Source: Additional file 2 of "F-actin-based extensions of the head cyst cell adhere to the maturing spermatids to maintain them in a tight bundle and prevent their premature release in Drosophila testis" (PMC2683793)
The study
In the fly testis, 64 sister spermatids develop together inside a capsule of two somatic cells, a head cyst cell and a tail cyst cell. The authors use imaging, drugs and genetics to study how the head cyst cell and the spermatid heads interact during the last stages before sperm leave for the seminal vesicle.

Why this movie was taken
It is the untreated live recording, to be compared with a testis treated with the microtubule drug vinblastine. An isolated wild-type testis carrying the sneaky-GFP transgene (y w; P[w+mc snky:GFP]), which marks acrosomes at the sperm heads, was kept in phosphate buffered saline. The region is the testis base. Single greyscale panel, confocal, 60× oil objective; one frame every 3 min, 20 frames, clock printed from 0 to 57 min. No scale bar. Red arrows mark acrosomes of elongating spermatids; white arrows mark compacted acrosome bundles. Other grey shapes are not identified.

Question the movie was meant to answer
How do the acrosomes of spermatids at different stages behave over time inside the testis?

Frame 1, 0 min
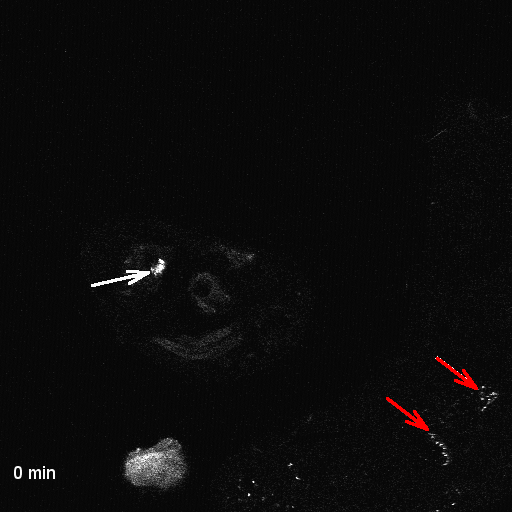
Each cyst here holds 64 sister spermatids, joined by incomplete cytokinesis and wrapped by a head cyst cell and a tail cyst cell. From other work, the spermatids elongate with their heads toward the testis base, and individualization then strips away excess cytoplasm and gives each its own membrane, while the heads pass from a staggered, conical array to a compact parallel bundle (PMC8689351). The tails later coil at the base, with the heads still anchored in the head cyst cell, until the sperm are released into the seminal vesicle. Sneaky is an acrosomal membrane protein, so its GFP fusion reports where each sperm tip sits (PMC1853072); no marker labels the head cyst cell or tails. The recording asks how firmly heads of different stages are held, and sets the untreated baseline for testing whether microtubules contribute.

At the start, two stages lie side by side. In elongating cysts (red arrows), the acrosomes are still resolved one by one, in a curved file in one group and a loose cluster in the other, so these sister heads are not yet tightly gathered. In the older cyst (white arrow), the acrosomes are packed into one compact, bright mass, as expected if the head cyst cell has drawn the heads together. The same tissue profile also shows a faint ring and smooth, diffuse crescents, which do not look like acrosomes. A single time point cannot show whether anything moves.

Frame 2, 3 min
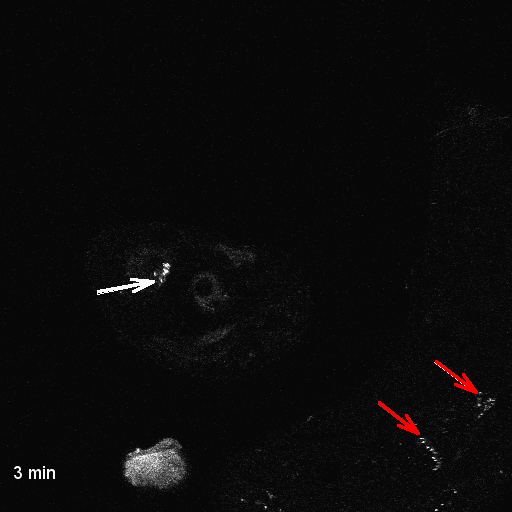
The elongating cysts shift their heads as groups while keeping the sisters in register. Over 3 min the curved file moves sideways by about a third of its own length with its acrosomes still in single file, and the loose cluster moves about two thirds as far with its arrangement largely kept. Because the two groups move by different amounts while a faint mark at the nearby tissue edge stays put, drift of the whole testis does not explain this well. Probably each cyst moves somewhat independently, its sister heads carried together by their shared cytoplasm or the enclosing head cyst cell. In other preparations cysts at the testis base also move extensively, even in saline, where the muscular sheath is quietest (PMC8689351), so forces within or between cysts are as plausible as sheath flexing.

The older bundle is displaced too, almost as far as the cluster, while the ring in the same tissue profile hardly moves. It now looks like a narrower, dimmer streak with some separate points. The diffuse crescents in that profile lose about a third of their signal over the same 3 min although the ring does not, so part of this tissue is probably tilting or leaving the optical section. The change is not yet evidence that the head cyst cell has loosened its hold.

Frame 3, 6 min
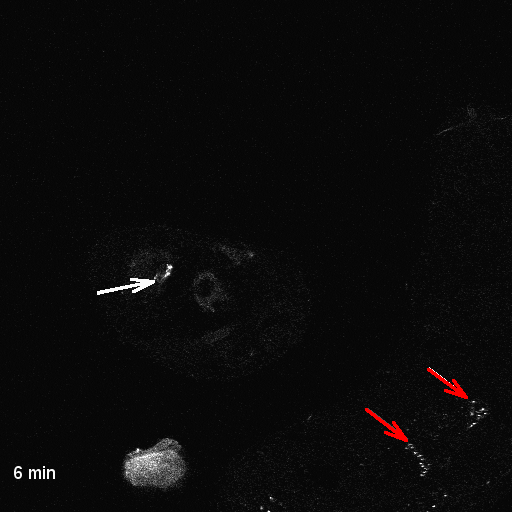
The elongating cysts are still being carried in the same general direction, and their sister heads keep their order: the file stays a gently curved row and the loose cluster keeps its triangular outline. The file travels somewhat further, mostly sideways, while the cluster heads more toward the cyst below it. Several unmarked bright points nearby, possibly acrosomes of other cysts, shift in a similar direction, while a faint mark at the tissue edge stays put. This weakens my earlier emphasis on independent cyst movement; a regional displacement of the testis contents, with cysts sliding somewhat past one another, now fits better. Sheath contraction or pressure from neighbouring cysts could drive it, but neither is visible.

The older bundle barely moves, and its scattered points again form a short, compact streak. That favours the bundle turning through the optical section over loosening at 3 min, and suggests its heads remain held together.

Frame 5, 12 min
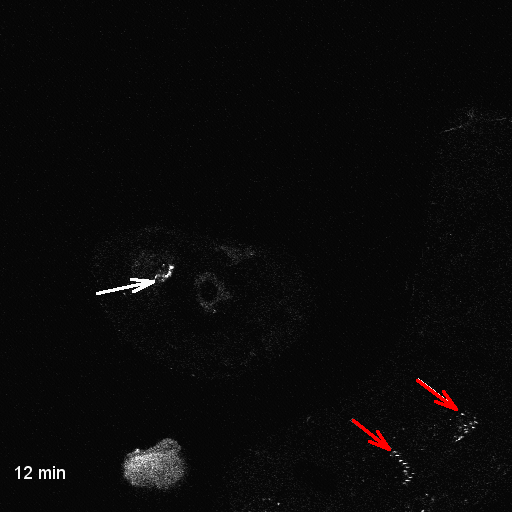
The elongating cysts keep travelling one way, each carrying its sister heads as a unit, but they no longer keep a common rhythm. The file slows by about a third compared with the first 6 min, while the cluster nearly keeps its pace, so the two now cover similar distances, the file more sideways and the cluster more obliquely. The file keeps its length and single-file order, and the cluster becomes only a little longer. That is what heads tethered within a shared cyst would do; heads moving independently should scatter. The faint mark at the tissue edge again stays put, so the contents are moving relative to the nearby testis boundary. Points close to the file travel with it, but those farther away do not clearly follow, which suggests a local flow or shear. Continuous travel without reversal makes brief sheath twitches less likely, although slow sheath tension or elongation of neighbouring cysts remains possible.

The older bundle stays in place but opens into a small hook of separate points. The diffuse crescents beside it have faded almost to background while the ring persists, so a shift in focal plane could explain this, and its heads still remain confined to one small area.

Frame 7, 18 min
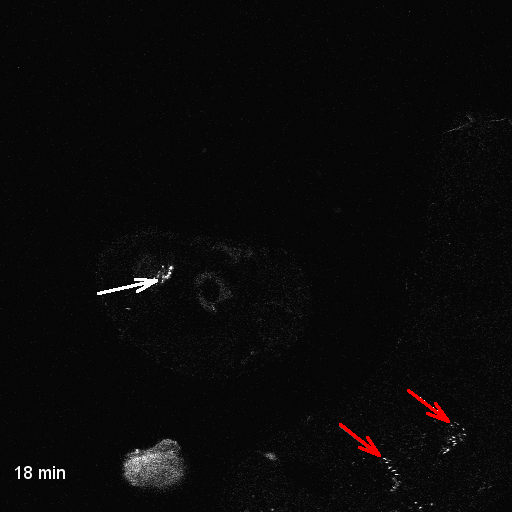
The elongating cysts continue their one-way travel without pausing or reversing, so their heads are displaced steadily rather than jiggling in place. The file slows further and still moves more sideways than the cluster, which now goes farther along a steeper oblique path while the mark at the tissue edge still holds. The file keeps its length and order but begins to turn, its axis swinging by several degrees as it travels. The cluster stretches a little toward its lower limb, which leads the movement, as if that end were being drawn or carried ahead of the rest. Sister heads may therefore be linked but able to yield, although some points may be entering focus. Slow shear among cysts, or a pull from the somatic cells or the spermatid bundle itself, remains possible.

The older bundle stays where it was, its hook now a slightly dimmer set of points within the same small area. That is consistent with firm anchoring in the head cyst cell. Yet this bundle lies in a tissue profile separated by a dark gap from the moving cysts, so the difference could be regional rather than due to stage. The new faint patch near the tissue edge, well away from the file, is unidentified and probably came into focus.

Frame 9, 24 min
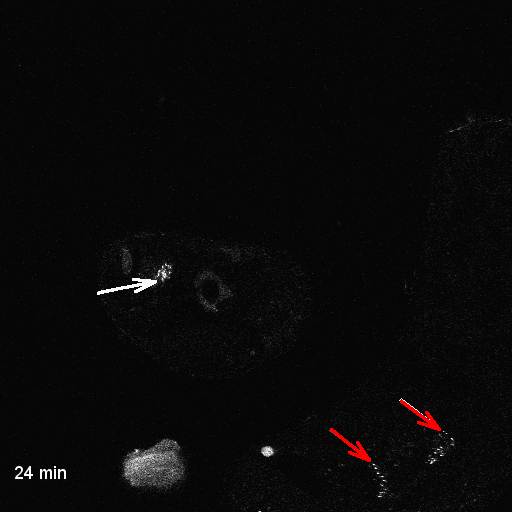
The elongating cysts are still carrying their sister heads along together, on the same oblique path and at about the same pace, now for 24 min without a visible reversal. The file keeps its order and the cluster keeps its bent outline. The cluster's stretching noted at 18 min has not clearly progressed, so it is weak evidence for yielding links. The bright points beyond the file leave the field in roughly the same direction, favouring regional displacement over each cyst propelling itself. What drives it remains unseen. Slow tension in the testis sheath or pressure among cysts fits, and microtubule-based pulling is untested here.

The older bundle holds its place while its open hook fills into a small, rounded group of acrosomes. Its heads are probably turning or entering the optical section within a confined space, rather than newly compacting, because a faint unidentified profile also appears beside them.

The patch near the tissue edge becomes bright and round without following the file. Its GFP-channel signal alone cannot identify it as an acrosome bundle.

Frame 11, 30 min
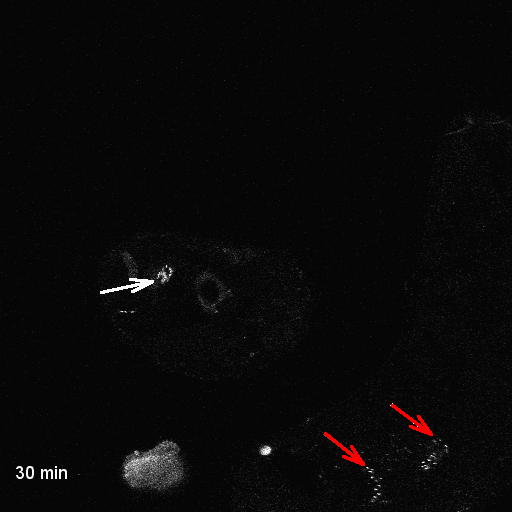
The elongating cysts are braking. In the first half of this interval they still drift along their oblique paths, and in the second half both the file and the cluster move less than half as far, with no reversal. They slow together, although the cluster still goes slightly farther, which points to a regional drive fading or meeting resistance rather than to one cyst stopping by itself. The file holds its length and bend, and the cluster keeps its bent outline, so the sister heads stay in formation as the motion dies away. The bright round patch hardly moves, so the region still shears rather than moving as a block. Its driver remains unseen.

The older bundle stays in place as a rounded group, with a narrow gap opening between a central clump of acrosomes and an arc along one side. The change is small and without spreading, so it argues against progressive compaction or release; the heads may be tilting slightly within a confined site. In the same tissue profile the neighbouring faint structure lengthens toward the bundle, so tissue there is probably shifting in depth. A few bright dashes near the edge lie along a single scan line and vary between frames; they are more likely brief glints on a thin strand than the acrosomes of another cyst.

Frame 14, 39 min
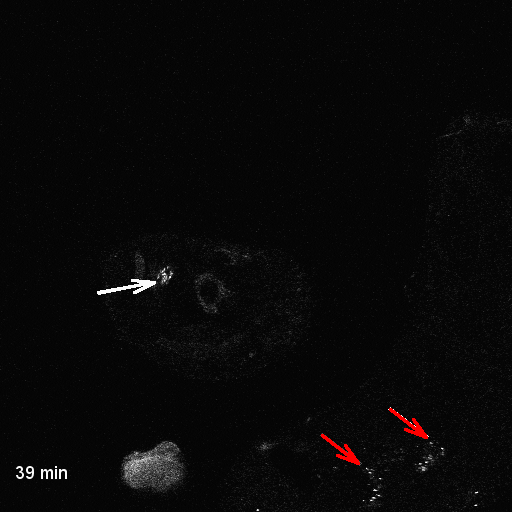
The elongating cysts have almost stopped travelling, and their sister heads stay grouped. Over these 9 min the file scarcely changes place and the cluster creeps only a short way along its old path, far less than the earlier pace predicts. The file's points look a little more staggered across its width, but they do not disperse. Slowing without a clear reversal would suit a displaced region settling as tension relaxes, perhaps after dissection, although a pull reaching its limit or meeting resistance is also possible.

The older bundle remains in place and keeps the same pattern, a central clump of acrosomes with an arc along one side, only slightly dimmer. Individual bright points can be matched across the interval, so the heads hold their positions relative to one another, as expected if the head cyst cell grips them as a set. The neighbouring faint profile shifts toward the bundle and the dashes at the edge disappear, while across the gap the round patch fades without travelling and new points appear beyond the cluster. Structures are probably still passing through the focal plane, so these losses do not show sperm release or degradation.

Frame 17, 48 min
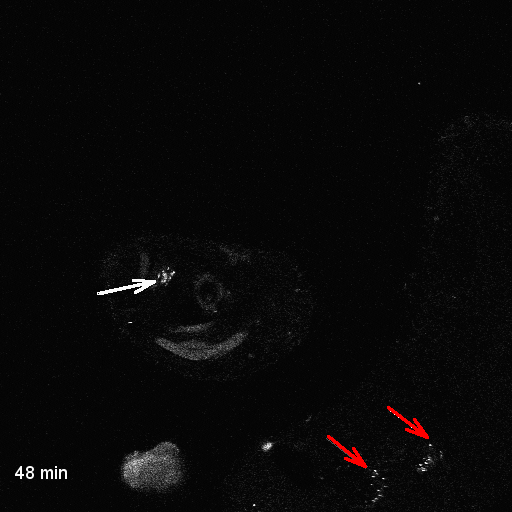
The file's cyst now slides slowly back, against its earlier direction, while the cluster's cyst stays almost still. The return is only about a tenth of the file's length, and its acrosomes keep their order along a gentle curve, so the sister heads are carried back together just as they were carried out. This fits elastic recoil of a displaced region, or pressure easing between cysts, with enough slack for one to slip past its neighbour; neither force is visible. The cluster shows fewer points along its upper limb, probably because some heads left the optical section.

The older bundle stays anchored. Its acrosomes fan slightly wider at one end but remain separate points in one small site, consistent with tilting and without visible release. In the same tissue profile, smooth crescents reappear in the place they occupied at 0 min, brighten within about 6 min to roughly twice their starting signal, and persist, while the ring beside them does not change. They probably came back into focus locally rather than through a shift of the whole tissue. Their diffuse signal does not resemble acrosomes; bundled spermatid tails are a guess.

The round patch brightens again in place, supporting the reading that its earlier fading was focal rather than loss.

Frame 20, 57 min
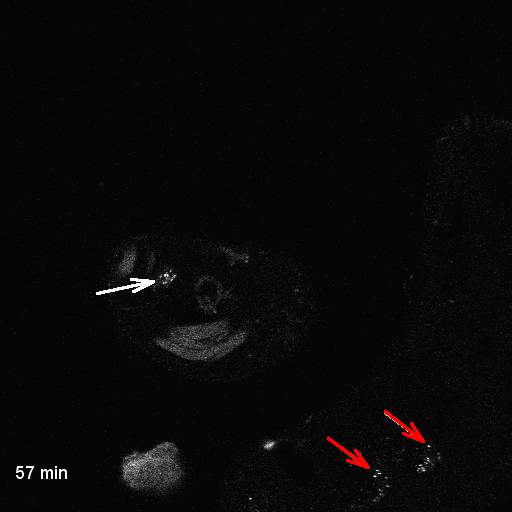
The elongating cysts end the recording almost at rest, their sister heads still grouped. The cluster stays put and the file makes another slight shift in the return direction, so since 36 min it has recovered just under a tenth of its outward travel. The file's lower points fade, probably because some acrosomes left the optical section, since its overall curve remains. A partial return fits relaxing tension better than steady driving. An active process running down in plain saline is still possible, but testes kept this way can coil and release sperm for up to 6 h (PMC8689351), so general failure within an hour seems unlikely.

The older bundle keeps its fan of separate points, dimming slightly and creeping by only a small fraction of its width. Its acrosomes do not withdraw as a group or stream away, so no release is seen in 57 min. Beside it, the crescents become a brighter, layered stack and a second bar brightens near the edge, while the ring hardly changes. Their layered, fibrous look suits coiled sperm tails entering focus, though folded tissue remains possible.

Overall, young heads travelled together, slowed and slipped slightly back, while the compacted heads stayed confined after an early shift. This suits firm holding by the head cyst cell, but regional differences remain a confound, and only the vinblastine comparison can address microtubules.

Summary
Sister spermatids share a cyst, and Sneaky-GFP marks their acrosomes while the somatic cells stay unlabelled. From 0 to about 27 min, two elongating groups travelled one way while the nearby tissue-edge mark held. Their heads kept a file and a bent cluster, as expected if shared cytoplasm or the enclosing cyst links them. The file was fastest in the first 6 min and slowed steadily, its axis turning by roughly 30° by 48 min; the cluster held its pace longer on a steeper path and lengthened by about a third. Both braked together between 24 and 30 min, after the file had moved about two of its own lengths. From 36 min the file slid back by just under a tenth of that distance while the cluster stayed almost still. Unequal paths suggest cysts slipping within a displaced region, but the driver is unseen. Cysts at the testis base are known to move extensively in saline preparations (PMC8689351).

The older bundle shifted by about its own width by 6 min, mostly in the first 3 min, then stayed confined. It was densest and brightest at 0 min, opened into a hook, and from 24 min kept one pattern of resolved points. Tilting or focus explains the early change best, though slight loosening remains possible. Its later dimming is no greater than that of the unmarked bright body outside the tissue, so it need not mean lost acrosomes. No release was visible.

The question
Partly. Acrosomes of elongating spermatids moved as coherent groups, as 0, 6 and 24 min show, then nearly settled by 39 min, with a small backward shift of the file to 57 min. Compacted acrosomes rearranged early but remained in one place, clearest from 6 to 57 min. This fits firmer holding in the older cyst. It does not prove a stage effect, because only one older bundle is marked and it lies in a separate tissue profile. A single optical plane also hides depth movement. In the vinblastine recording, the compact bundles likewise stayed near their places for 27 min, and the loose groups that could be followed stayed grouped and moved less than here. It is one testis in another orientation and a shorter movie, so it gives no firm microtubule effect; repeats are needed.

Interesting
1. The file slowed, then moved partly back while the cluster stayed. Cysts may be elastically tethered and able to slip separately. The reversal is clear but small, the mechanism a guess. Label cyst membranes and sheath muscle, track them in 3D, and compare relaxed or cut sheaths.

2. Crescents beside the older bundle were present at 0 min, faded to background by about 9, and returned in the same place from 42 min, brighter than before, while the ring beside them barely changed. This suggests local depth movement or folding. In the vinblastine movie similar diffuse bands run directly behind compact acrosome bundles, so spermatid tails are the leading guess. I am confident of the recurrence, less of the identity. Use z-stacks with a tail marker such as Don Juan-GFP, a muscle marker, and testes without the transgene to check autofluorescence.

3. The bundle's acrosomes opened and then held one pattern for over 30 min without leaving their site. The head cyst cell may grip the group while allowing limited tilting. In other work an actomyosin basket in this cell keeps the heads bundled, and cutting it by laser splays them (PMC8689351). Confidence is low here, because focus could produce the early opening. Image it in 3D with head cyst cell membrane and actin labels, then perturb actin and microtubules separately.

